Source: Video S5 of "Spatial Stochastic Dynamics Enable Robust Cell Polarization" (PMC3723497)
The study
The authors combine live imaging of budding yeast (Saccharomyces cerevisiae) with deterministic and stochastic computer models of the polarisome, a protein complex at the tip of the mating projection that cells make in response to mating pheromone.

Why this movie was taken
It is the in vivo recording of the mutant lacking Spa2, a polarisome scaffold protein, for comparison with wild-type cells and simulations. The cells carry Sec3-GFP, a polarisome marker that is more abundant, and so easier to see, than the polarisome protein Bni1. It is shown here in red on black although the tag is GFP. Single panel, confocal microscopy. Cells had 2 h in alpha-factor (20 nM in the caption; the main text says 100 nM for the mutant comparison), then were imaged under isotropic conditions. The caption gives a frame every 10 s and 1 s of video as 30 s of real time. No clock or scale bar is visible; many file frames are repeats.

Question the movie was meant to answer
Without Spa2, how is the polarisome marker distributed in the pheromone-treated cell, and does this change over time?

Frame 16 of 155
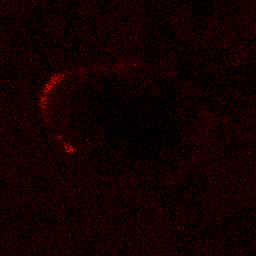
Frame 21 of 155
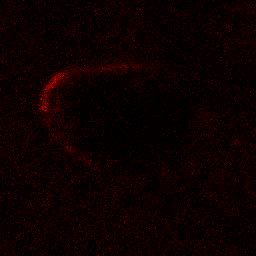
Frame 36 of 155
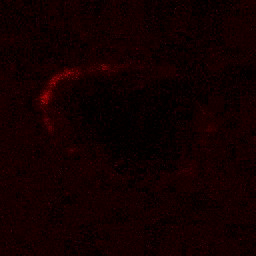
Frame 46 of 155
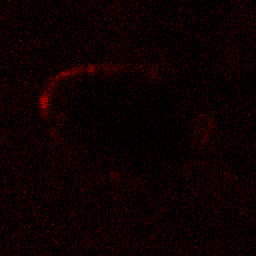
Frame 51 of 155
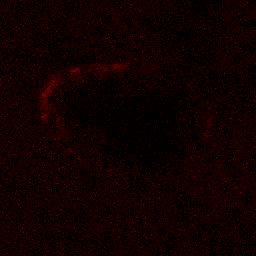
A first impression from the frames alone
Sec3-GFP clusters keep re-forming at one far-shoulder site: a local polarity hot spot in the spa2 mutant. Seen: compact clusters appear at nearly the same cortical position in frames 9-16, 61-69, 103-108 and 121-151, with faint patches there in 31-36 and 86. Between episodes the site fades to a trace or noise. Free, random nucleation should scatter clusters over the permissive cortex; instead they return to one place, so the site seems to keep a memory after most Sec3 has gone. Inference: residual Cdc42-GTP or Bni1 below detection, a septin or bud-scar edge, local curvature, or a nascent second projection could carry it. A structure moving in and out of the confocal slice could also produce the blinking.

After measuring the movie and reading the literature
One off-tip Sec3 cluster flickers in place
In one filmed yeast cell lacking the scaffold Spa2, a small cluster of the secretion marker Sec3 away from the tip brightens and dims about four to six times in five minutes at nearly the same spot, although the reason it stays there was not tested.

The cause of this finding could not be tested: there is one mutant cell, one optical plane and one marker. What follows is a position measurement and an inference from it.

Yeast answering pheromone gathers its growth machinery in one compact spot. Without the scaffold Spa2 the marker Sec3 spreads into an arc with several foci. The first reader saw one focus on the far shoulder return to the same place.

The pixels support the place. The file has 31 distinct images with sub-pixel drift. The strongest far-shoulder peak falls within 6 px of one position in 24 of 31 images, about 6 being expected by chance. Randomly shifting blocks of images rarely reproduces this (p=0.0002-0.005 for blocks of 3-15), and it survives leaving out the last bright run, dropping high-background images and normalising to the arc. Limits: in 7 of 31 images the strongest peak is elsewhere, the position wanders by several pixels, and the opposite shoulder passes the same test in one wide zone though not in narrower ones. I therefore claim one pinned site, not the only one.

'Re-forming' is less secure. Signal is 3 SD above background in 23 of 31 images, but only 20 exceed 2 SD by local contrast, and a pooled dark interval keeps a small excess. Image 23 shows nothing. Dim persistence and true loss both remain possible. Neither the arc nor neighbouring cortex dims with the site, and spot width does not track brightness, against simple defocus; local movement in depth is not excluded. The site ridge also moved about 3 px outward, so a small bulge stays open.

The reader inferred memory because free nucleation should scatter clusters. The authors' mutant simulation weakens this: without any landmark, and with non-diffusing actin cables, foci hold position, and one returns after seven images, though 2.5 degrees away. I favour local self-reinforcement (0.45) over a landmark (0.22) or slice movement (0.2); all three are inference.

The source paper describes multiple noisy, transient foci, in snapshots; its kymographs are wild type. The nearest paper opened, from the same group, calls mutant mini-cluster movement 'highly random' and plots related mutants over time (figure not viewed). What is left is a modest qualification from 1 of 1 cell: at least one cluster can stay put. Z-stacks of many spa2 cells with Bni1 and septin markers, and matched wild-type Sec3 movies, are needed.

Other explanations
1. A landmark or barrier (septin structure at the projection base, bud scar, curvature edge), about 0.22. For: single clear site at a shoulder for 5 min; wild-type septin peaks lie about 2 um from the cap centre, but S5 has no scale bar. Against: mirror side (s=115) uncorrelated (rho -0.22, p=0.24) and not convincingly pinned (zone-dependent). Marker test impossible here.

2. A permanent structure moving through the confocal slice, about 0.2. For: one plane, a dim remnant, paired bright images. Against: site brightness does not follow arc (rho -0.07), gap (-0.12) or cortex beyond (-0.20), and spot width does not change with brightness in 19 brighter images (rho -0.09, p=0.72). The width test cannot judge the dimmest images. Local z movement stays open.

3. Nascent second projection or local bulge, about 0.06. For: ridge at the site shifts about 3 px outward, arc ridge does not. Against: small, partly whole-cell shift, and a changing spot shape could do the same.

4. Display scaling or compression as cause of the recurrence, about 0.04. Background jumps (12 to 23) and block edges are real, but the site persists in the 20 low-background images and after arc normalisation. Contrast in images 4, 13, 14, 25 and 27 may be exaggerated.

5. Chance return, about 0.03: block-shift p=0.0002-0.005, in one cell whose site was chosen after viewing.

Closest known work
Nearest opened: PMC8824340 (passages). Same group; Sec3-GFP mini-clusters in spa2 mutants, said to show 'highly random movement'; Fig. 9A plots position against time for 300 s, but in NdeltaN200-spa2 and rescue strains with Pea2-GFP (caption read, figure not viewed, so a fixed site there cannot be excluded). Left as new: one pinned, flickering site in a full spa2 deletion cell with Sec3.

PMC3723497 (source, opened): same movie, multi-focus phenotype; no site followed in time.

PMC10569529 (opened by passages): Cdc42 particle simulations in which clusters form, disappear and re-form; emphasis on relocation, nothing found on return to one place.

PMC12483322 (opened by passages): septins at the projection base in wild type; no spa2 mutant Sec3 foci.

PMC8315557, PMC12450465: abstracts only.

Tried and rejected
Stale codec blocks; drift; whole-image scaling; whole-cell focus change and defocus broadening (bright images only); uniform random placement. Weakened by tests: complete disappearance between episodes (pooled dim excess about 2.8 SD); 'only one pinned site' (upper shoulder significant in one wide zone); 'no outward movement' in my first report (3 px ridge shift found); exact return in simulation S6 (2.5 degrees off).

